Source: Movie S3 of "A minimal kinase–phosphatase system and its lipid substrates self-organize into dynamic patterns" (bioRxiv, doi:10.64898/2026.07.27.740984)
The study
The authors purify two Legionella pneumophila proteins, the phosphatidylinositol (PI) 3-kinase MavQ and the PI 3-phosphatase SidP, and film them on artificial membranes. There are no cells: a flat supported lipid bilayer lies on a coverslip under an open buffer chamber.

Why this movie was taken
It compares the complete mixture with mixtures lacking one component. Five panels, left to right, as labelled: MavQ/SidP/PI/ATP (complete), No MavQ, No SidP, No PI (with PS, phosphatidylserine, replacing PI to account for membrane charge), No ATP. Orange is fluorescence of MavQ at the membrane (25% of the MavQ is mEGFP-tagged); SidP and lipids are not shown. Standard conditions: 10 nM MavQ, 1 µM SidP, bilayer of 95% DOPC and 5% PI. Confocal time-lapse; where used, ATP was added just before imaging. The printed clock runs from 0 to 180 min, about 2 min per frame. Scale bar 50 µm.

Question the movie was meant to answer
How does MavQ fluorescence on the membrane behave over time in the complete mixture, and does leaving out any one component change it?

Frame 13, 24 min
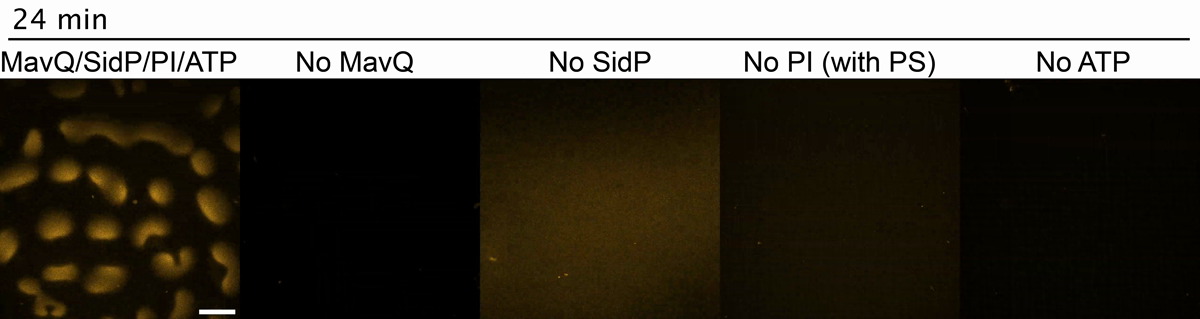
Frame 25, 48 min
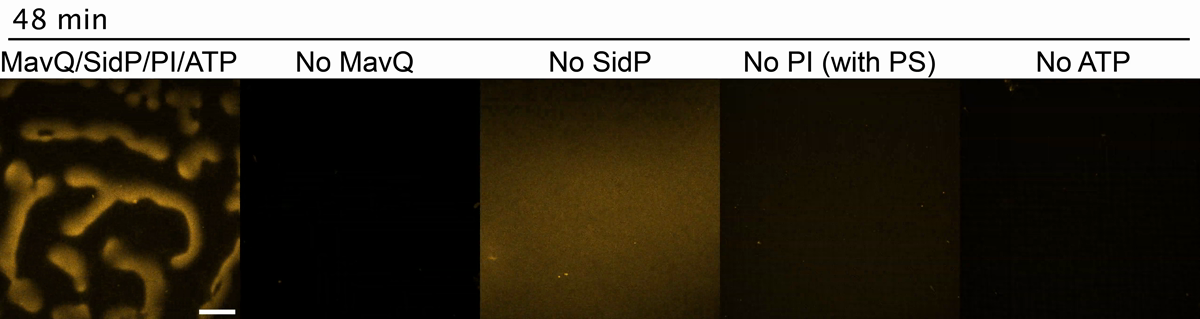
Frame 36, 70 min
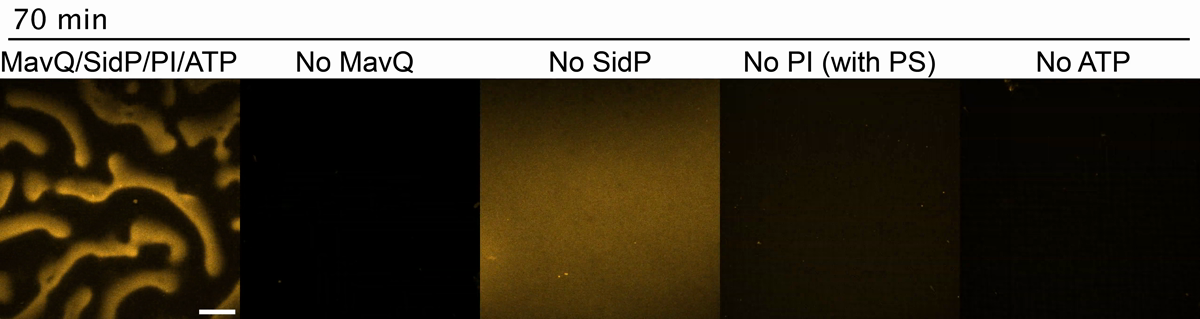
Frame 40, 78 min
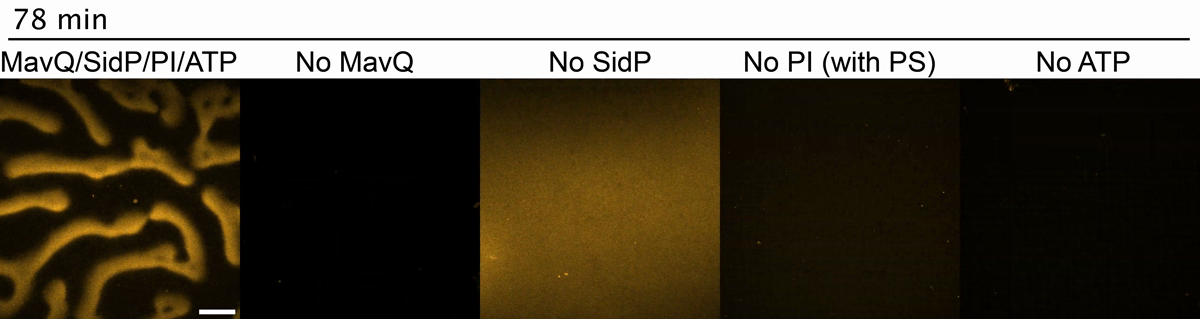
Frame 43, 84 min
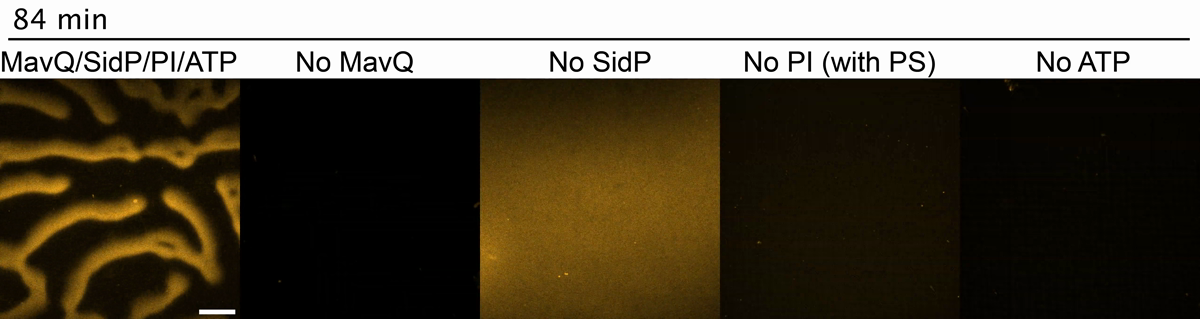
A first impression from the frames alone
SidP, the opposing phosphatase, goes with denser local MavQ than kinase alone reaches at the same time. From about 14 to 24 min MavQ domains in the complete mixture are clearly brighter than the uniform membrane without SidP, although SidP should remove the PI3P that MavQ binds. By 180 min the two look similar. SidP therefore does not only cap MavQ; it goes with early concentration of MavQ into patches. Clearing the gaps may free a limited MavQ pool (10 nM) for the domains, or SidP may help hold MavQ on the membrane. The panels are single fields and identical gain is assumed, not stated.

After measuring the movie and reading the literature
Opposing phosphatase accompanies denser early kinase patches
In one pair of wells, a Legionella lipid kinase packs into membrane patches about twice as bright as the even layer it forms alone, even though the added partner enzyme removes the lipid it binds; the paper already reports that part of the partner strengthens the kinase's membrane binding, and the cause of the brightness in these patches was not tested.

What is missing comes first: no movie offers replicate zero-SidP wells beside patterned wells, and no data separate binding from phosphatase activity in wild-type SidP. Cause is therefore inferred.

MavQ makes PI3P and binds it; SidP removes PI3P. Over the S3 field SidP does lower bound MavQ: the background-subtracted total is 0.50 of the SidP-free field at 10 min, 0.76 at 24 min and 0.39 at 180 min. Locally the order reverses. In this one pair of fields, with image rows matched to cancel shading, domains are 2.3 times as bright as the SidP-free layer at 20-24 min (10 of 10 bands), 1.7 at 60 min and 1.25 at 180 min. Before about 10 min kinase alone is ahead. Saturation, repeated frames and gross defocus do not explain it, and Fig. S2C states comparable contrast.

S6 gives a partial repeat against a 1x-SidP lane. At 24 min, 9 of 14 patterned lanes exceed it by more than a quarter: 5 of 6 at 10 nM MavQ, 2 of 2 at 2 nM, but only 2 of 6 at 5 nM. The nominal S3 mixture gives 1.9. By 180 min 6 of 14 remain. No-SidP replicates in Fig. S2D differ nearly four-fold. The direction is credible at 10 nM; the factor and any wider claim are not secure.

The likeliest reason is already in the paper: phosphatase-dead SidP and the isolated SidP C-terminal domain speed and raise MavQ binding (Fig. S5C), which the authors attribute to high-avidity binding. Their contact was known earlier. A drained pool does not explain the dim kinase-only layer, since the same 10 nM supports far more bound MavQ with the SidP domain present, and 10 nM is well below the bead Kd of 82 nM. Funnelling from gaps through unstirred buffer may still add; the 20-min excess looks larger than the mutants give then. Lipid focusing is unlikely at 5% PI, where labelled PI is weakly excluded.

What remains is narrow. The paper plots field averages, which hide the domain comparison. Its model makes SidP purely a remover, and its late simulated waves are dimmer than full coverage (195-205 against 246 in patterned lanes at M = 8 and 16), opposite to S6 at 10 nM from 10x to 100x. The model's early ordering was not tested. Against this, replicated field averages in Fig. S3B change little from 1x to 50x. The observation is real in this movie, its direct-binding explanation is reported, and little is left as new.

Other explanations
1. Funnelling of MavQ from cleared gaps (25% as dominant cause; may add to the first). FOR: S3 field total falls with SidP while domains brighten; domains cover 17-32% of the field; MavQ total is near 1:1 with PI at 1%, 1 pmol per well. AGAINST simple exhaustion: the same 10 nM gives several times more bound MavQ with C554S or CTD. Local transport limits in unstirred buffer were not tested.
2. Well-to-well or imaging variation (20%). FOR: No-SidP field means in Fig. S2D run from about 1.2 to 4.6 in five replicates, group means about 2.0 versus 2.3; 5 of 14 S6 lanes show no excess; the 1x lane at 10 nM is dimmer at 18-38 min than that at 5 nM, although contrast is matched only within rows. AGAINST: stated matched contrast; 10 of 10 bands at 24 min; 5 of 6 lanes at 10 nM.
3. Lipid focusing into domains. FOR: PI3P probe enriched there (Figs. 3B, S6A). AGAINST: at 5% PI the labelled PI pool is weakly excluded (Figs. 3C, S6A). Minor.
4. Saturation or bleaching in S3: rejected; No SidP rises throughout.

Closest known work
Source preprint 10.64898/2026.07.27.740984 (PMC13483921; read through its PDF and figures): nearest. Same proteins; reports the binding enhancement with phosphatase-dead SidP and CTD. Left as new: only the comparison of wild-type domains with kinase alone.
PMC5199130 (opened, passages): SidP binds MavQ through its CTD; catalytically dead SidP still suppresses MavQ in yeast. Same contact, opposite functional direction, no membrane density.
PMC9470164 (opened, passages): PIP5K against a 5-phosphatase forms bistable domains through product binding and dimerisation; no phosphatase-driven rise in kinase density in the passages read.
PMC3854456 (opened, passages): Min model, cooperative binding plus removal by MinE; no density gain from the antagonist in the passages read.
Hsieh 2021 Science (source ref. 14): searched for, not found, not opened.

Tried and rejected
Saturation and repeated frames; uneven field (row matching; repeated in S6); gross defocus; global exhaustion of MavQ (contradicted by Fig. S5C). My first reading that the S6 100x lane shows only a 1.2-fold excess was an artefact of unmatched rows; matched, it is 1.7-1.9. A simulation of the published model was planned and not run: Table S1 exponents are garbled in the text. S20 starts from settled patterns, so the early ordering in the model is untested. Some S6 lanes are saturated late (22% of pixels at 10 nM 20x, 10% at 50x, 180 min), making late ratios lower bounds. Some S6 band ratios vary widely (for example 3.0-11.1 at 24 min in 10 nM 20x), because the dark edge of the 1x lane inflates them.

